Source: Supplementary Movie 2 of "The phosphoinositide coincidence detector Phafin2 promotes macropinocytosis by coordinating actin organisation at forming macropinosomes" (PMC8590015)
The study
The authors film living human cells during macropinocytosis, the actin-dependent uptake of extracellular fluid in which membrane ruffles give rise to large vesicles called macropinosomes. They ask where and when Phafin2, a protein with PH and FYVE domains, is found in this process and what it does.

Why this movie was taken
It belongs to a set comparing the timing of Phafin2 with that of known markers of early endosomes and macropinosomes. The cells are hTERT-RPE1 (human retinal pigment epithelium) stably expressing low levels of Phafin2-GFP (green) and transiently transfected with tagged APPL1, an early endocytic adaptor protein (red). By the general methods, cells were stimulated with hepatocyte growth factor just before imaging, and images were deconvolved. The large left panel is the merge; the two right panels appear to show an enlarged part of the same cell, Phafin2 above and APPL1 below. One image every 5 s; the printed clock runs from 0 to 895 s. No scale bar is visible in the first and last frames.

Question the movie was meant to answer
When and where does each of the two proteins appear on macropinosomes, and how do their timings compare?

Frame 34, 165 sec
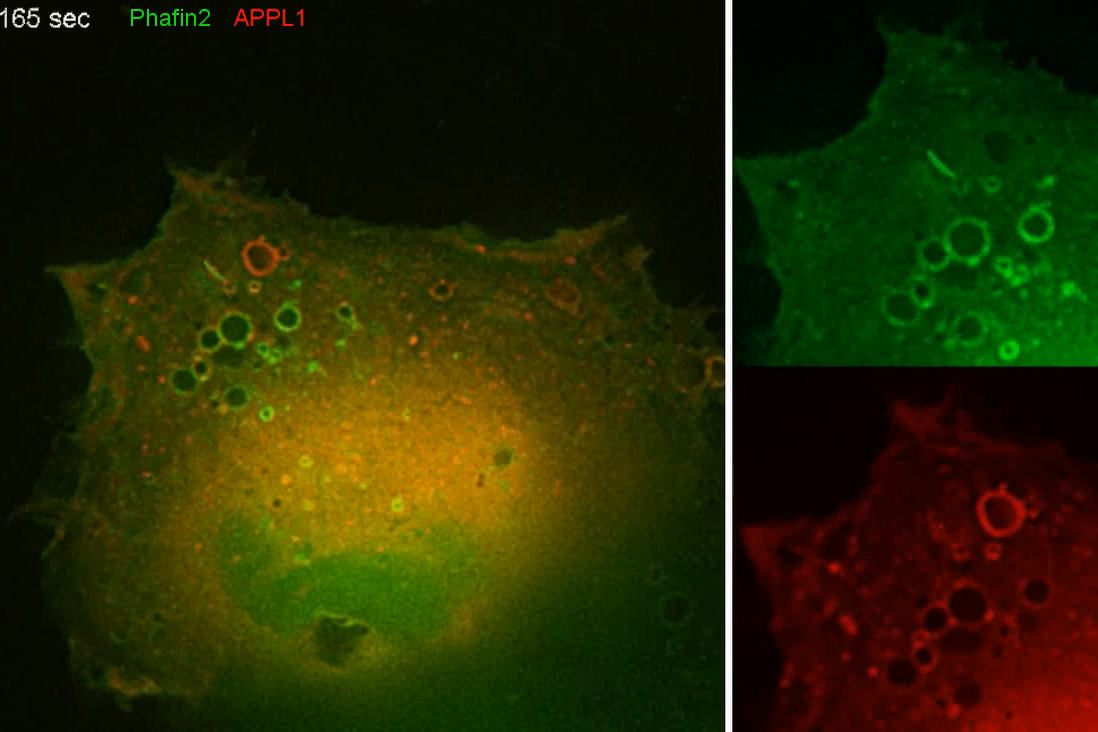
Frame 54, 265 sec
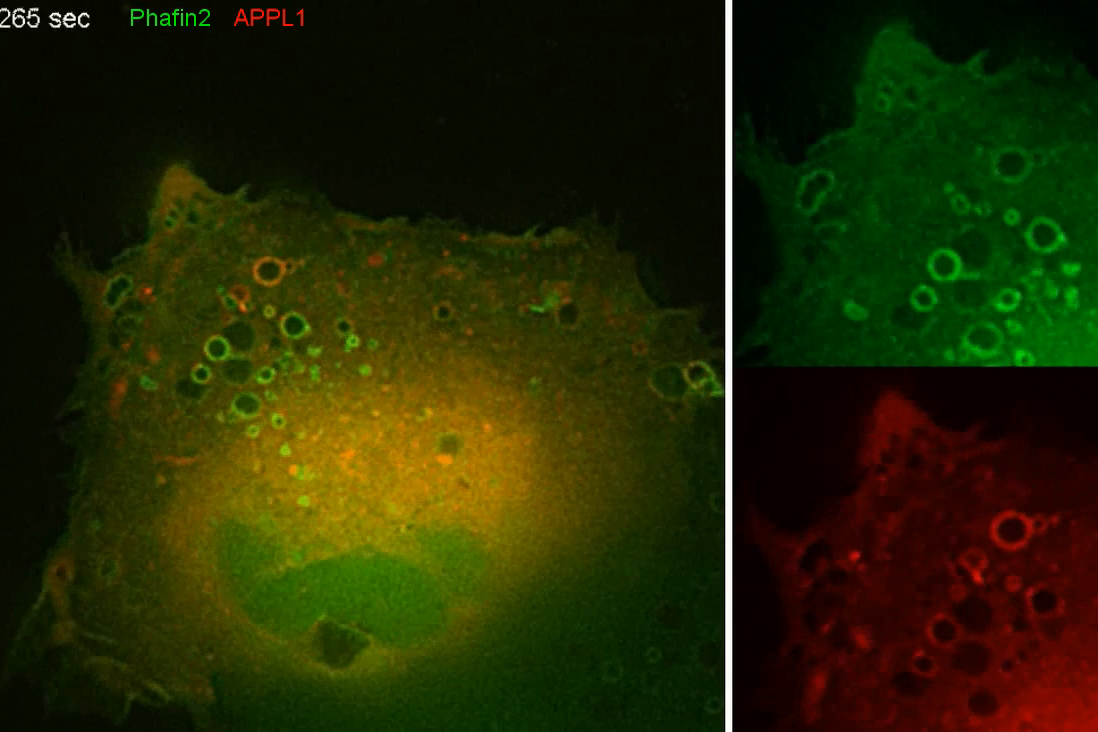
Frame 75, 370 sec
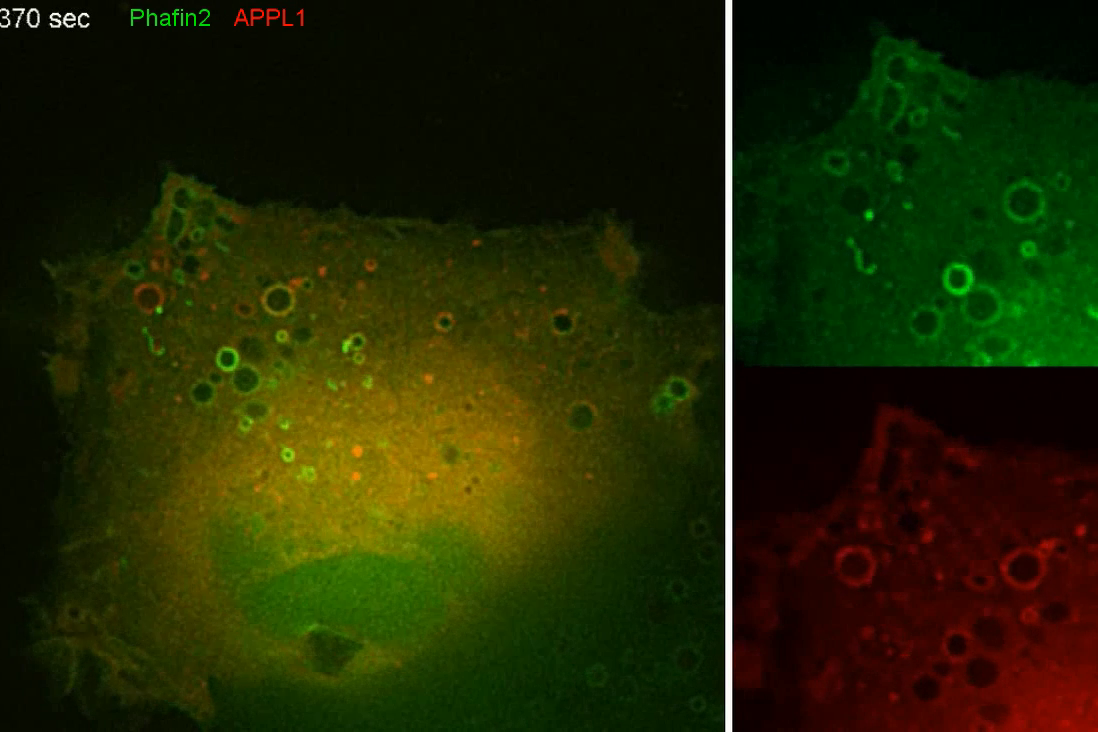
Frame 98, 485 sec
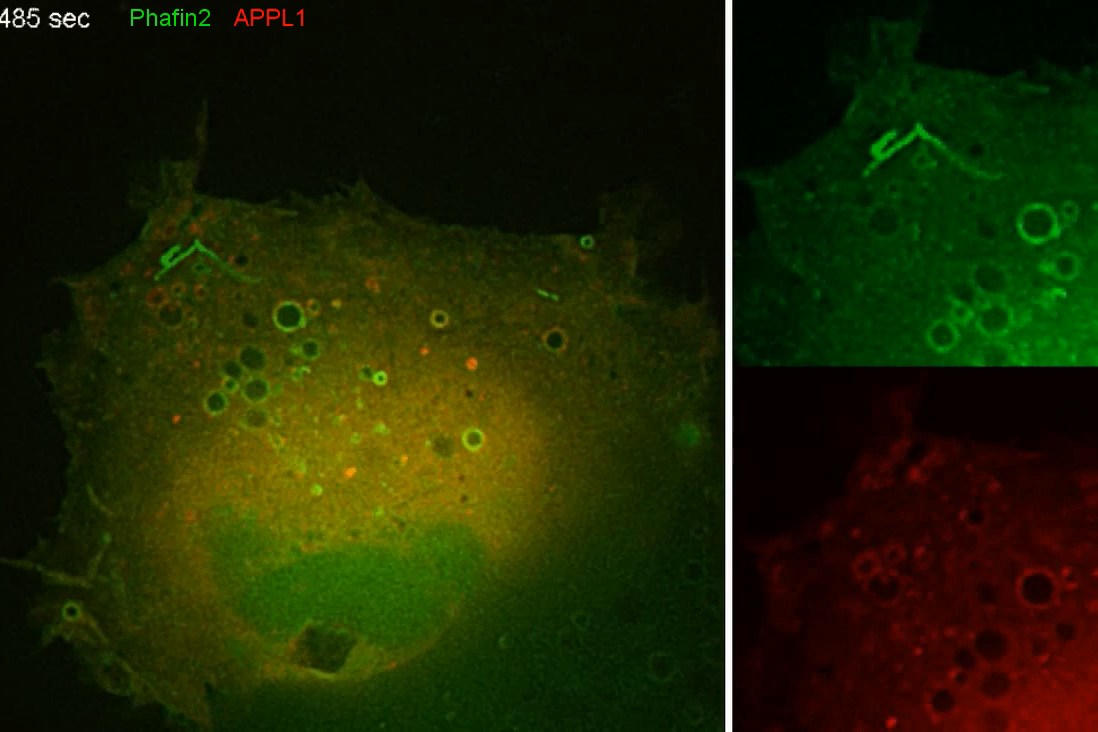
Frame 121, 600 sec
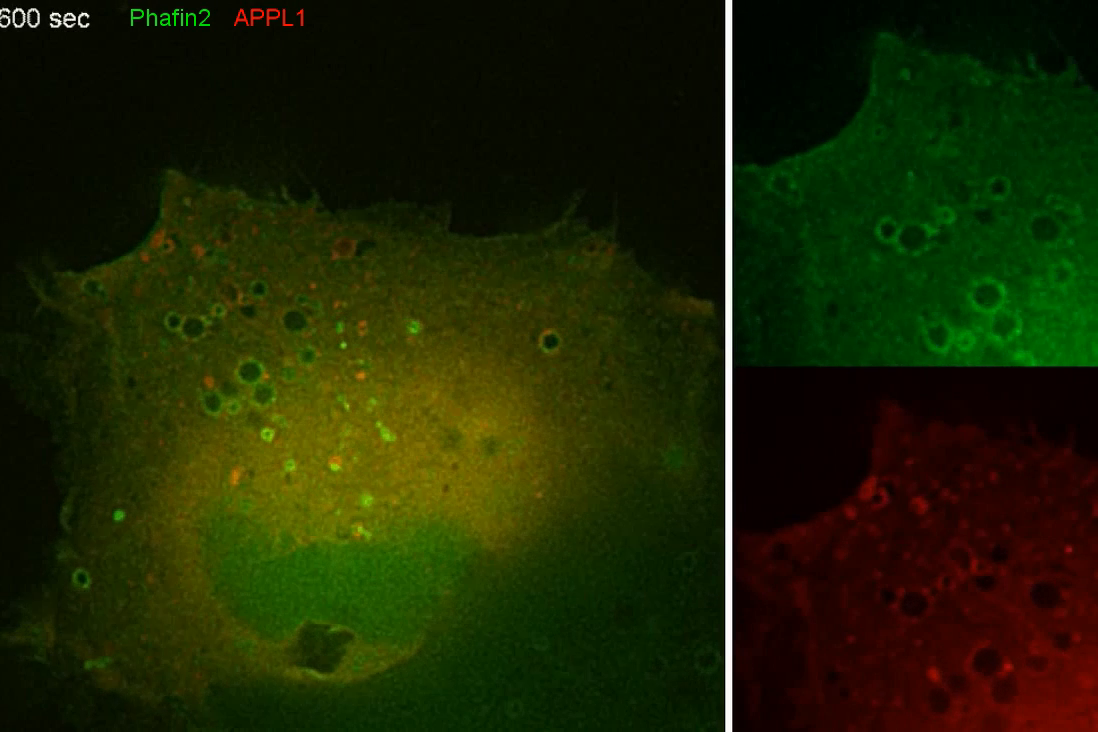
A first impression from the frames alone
Early Phafin2 lights up membranes as compartments flatten into strands. Frames: at 305-315 s a closed Phafin2 outline becomes a strand. At 420-445 s a large lumen vanishes just as Phafin2 abruptly lines branched strands and loops, which last until about 540 s with almost no APPL1. Here Phafin2 peaks during or after loss of shape rather than only at successful closure. Inference: the lipid signal may mark membrane being squeezed by cortical actin, or failed sealing, and Phafin2 may try to rescue it. Tubules rather than flattened vesicles remain possible.

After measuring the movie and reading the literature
Early Phafin2 coats vesicles as they flatten
In one filmed cell, two newly forming drinking vesicles lost their round shape and flattened into threads while coated with the early marker Phafin2, and in one of the two the next marker, APPL1, never appeared on the threads.

Phafin2 flashes on a new macropinosome just after it seals, then leaves, and APPL1 follows. The first reader saw it also light up compartments that were flattening. Both named events (2 of 2, one cell) are there in the pixels.

In the lateral zone an irregular closed outline at 305 s is a strand by 315 s, Phafin2 contrast rising from 0.63 to 1.17. The bright ring seen just before is a neighbour that stays round and gains APPL1. In the front corner a cluster of voids, already shrinking, loses most of its dark area between 425 and 440 s as Phafin2 appears on branched strands and around residual voids. The coat brightens until about 505 s and is last seen at 530 s.

APPL1 on the corner strands never exceeds 0.07, level with the flanks, while it reaches 0.96 on the one surviving vesicle measured. On the lateral strand APPL1 lies up to about 0.3 above the flanks, so there its absence is not shown. The corner duration, 95-100 s, is long against a mode of 40 s but inside the published tail to 110 s. 'Stalled' therefore rests on one event.

Neither sealing, actin nor fluid can be tested in this movie. Of five other movies opened, one (Movie 1) shows an outline flattening into a Phafin2 strand. Phafin2 rises there while the membrane marker falls, which speaks against edge-on membrane alone, though much of the ratio change is shared across the cell. One strand in Movie 13 keeps 0.78-0.90 of its surface label in acid in seven of eight pairs, against 0.20-0.37 for filopodia. It is probably sealed; green bleed-through may contribute, and another Phafin2-positive patch nearby was more acid-sensitive. Movie 16 shows squeezed vesicles that survive, Movie 15 no clear strand in sampled frames, and Movie 12 has no Phafin2 channel.

My reading, about 65% likely: some macropinosomes flatten in cells with wild-type Phafin2 and the flattened membrane carries the first-phase coat (3 events). Why they flatten, whether fluid left through an open neck, and whether Phafin2 tries to rescue them are untested.

The source paper reports squeezing, frequent collapse, and rare tubules shown in knockout cells without Phafin2. Fig. 2a,b plots APPL1 timing on vesicles with a round example. In what I read, Phafin2 on flattened strands is not described. Related lumen-to-tubule conversion is known for Rab10 in macrophages. I call this a new case of a known kind.

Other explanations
1. Ruffle folds or open cups seen edge-on (about 12%). For: single plane, ruffling corner, sealing not tested here. Against: closed lateral outline before it flattens; Phafin2 rises while membrane marker falls in 1 Movie 1 event; 1 Movie 13 strand mostly acid-protected; the paper finds Phafin2 only on sealed vesicles.

2. Tubules pulled from intact macropinosomes (about 12%). For: long, thin, branching; Phafin2 takes part in JIP4 recycling tubules. Against: those belong to early, later-stage macropinosomes, and JIP4 is absent from the nascent Phafin2 stage. No parent ring remains here.

3. Lumens leave focus while unrelated tubules enter (about 11%). For: single plane; the corner lumen was shrinking before Phafin2 came. Against: strands lie on the borders of the vanished voids and loops surround residual voids; two places in this cell and one in Movie 1.

4. Phafin2 marks failed sealing (first reader). Not favoured: 1 tested strand is mostly acid-protected, with the bleed-through caveat. Late sealing of an emptied compartment stays open.

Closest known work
Nearest: PMC8590015 (source, opened). Same: Phafin2-positive vesicles are squeezed; many forming macropinosomes never reach endosomal identity; tubule during collapse. Left as new: the Phafin2 coat seen on flattened strands with wild-type Phafin2 (3 events) and no APPL1 on them (1 event).

PMC8203412 (passages opened): macrophage premacropinosomes shrink into long Rab10 tubules lacking Rab5. Same: lumen replaced by tubules without early endosome markers. Differs: unclosed, Rab10, PI3K-independent; I saw no Phafin2 data in the passages read.

PMC8355319 (passages opened): without PI3K activity, ruffles that look closed collapse back to the surface. Differs: inhibitor-driven, no Phafin2, no labelled strands in the passages read.

PMC8325962 (passages opened): Phafin2/JIP4 recycling tubules on early macropinosomes. Differs: later stage; JIP4 absent from the nascent stage.

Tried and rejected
A check: bright areas all zero from a code error; discarded. A check printed nothing; discarded. A check: automatic annulus drifted off the survivor and showed no APPL1; replaced by the registered, centre-fitted control in a check, whose frames before 315 s caught a neighbouring hole and are not used. A check's hole-free object detector also picked up clustered rings, so no strand count for the whole movie is given. The idea that the 260-295 s ring becomes the strand was rejected. Movie 13's lower-left patch is more acid-sensitive (local red about 30-40 acid versus 50-85 neutral) and overlaps surface folds: a Phafin2-positive area that does not look fully sealed, counted against a general sealing claim.

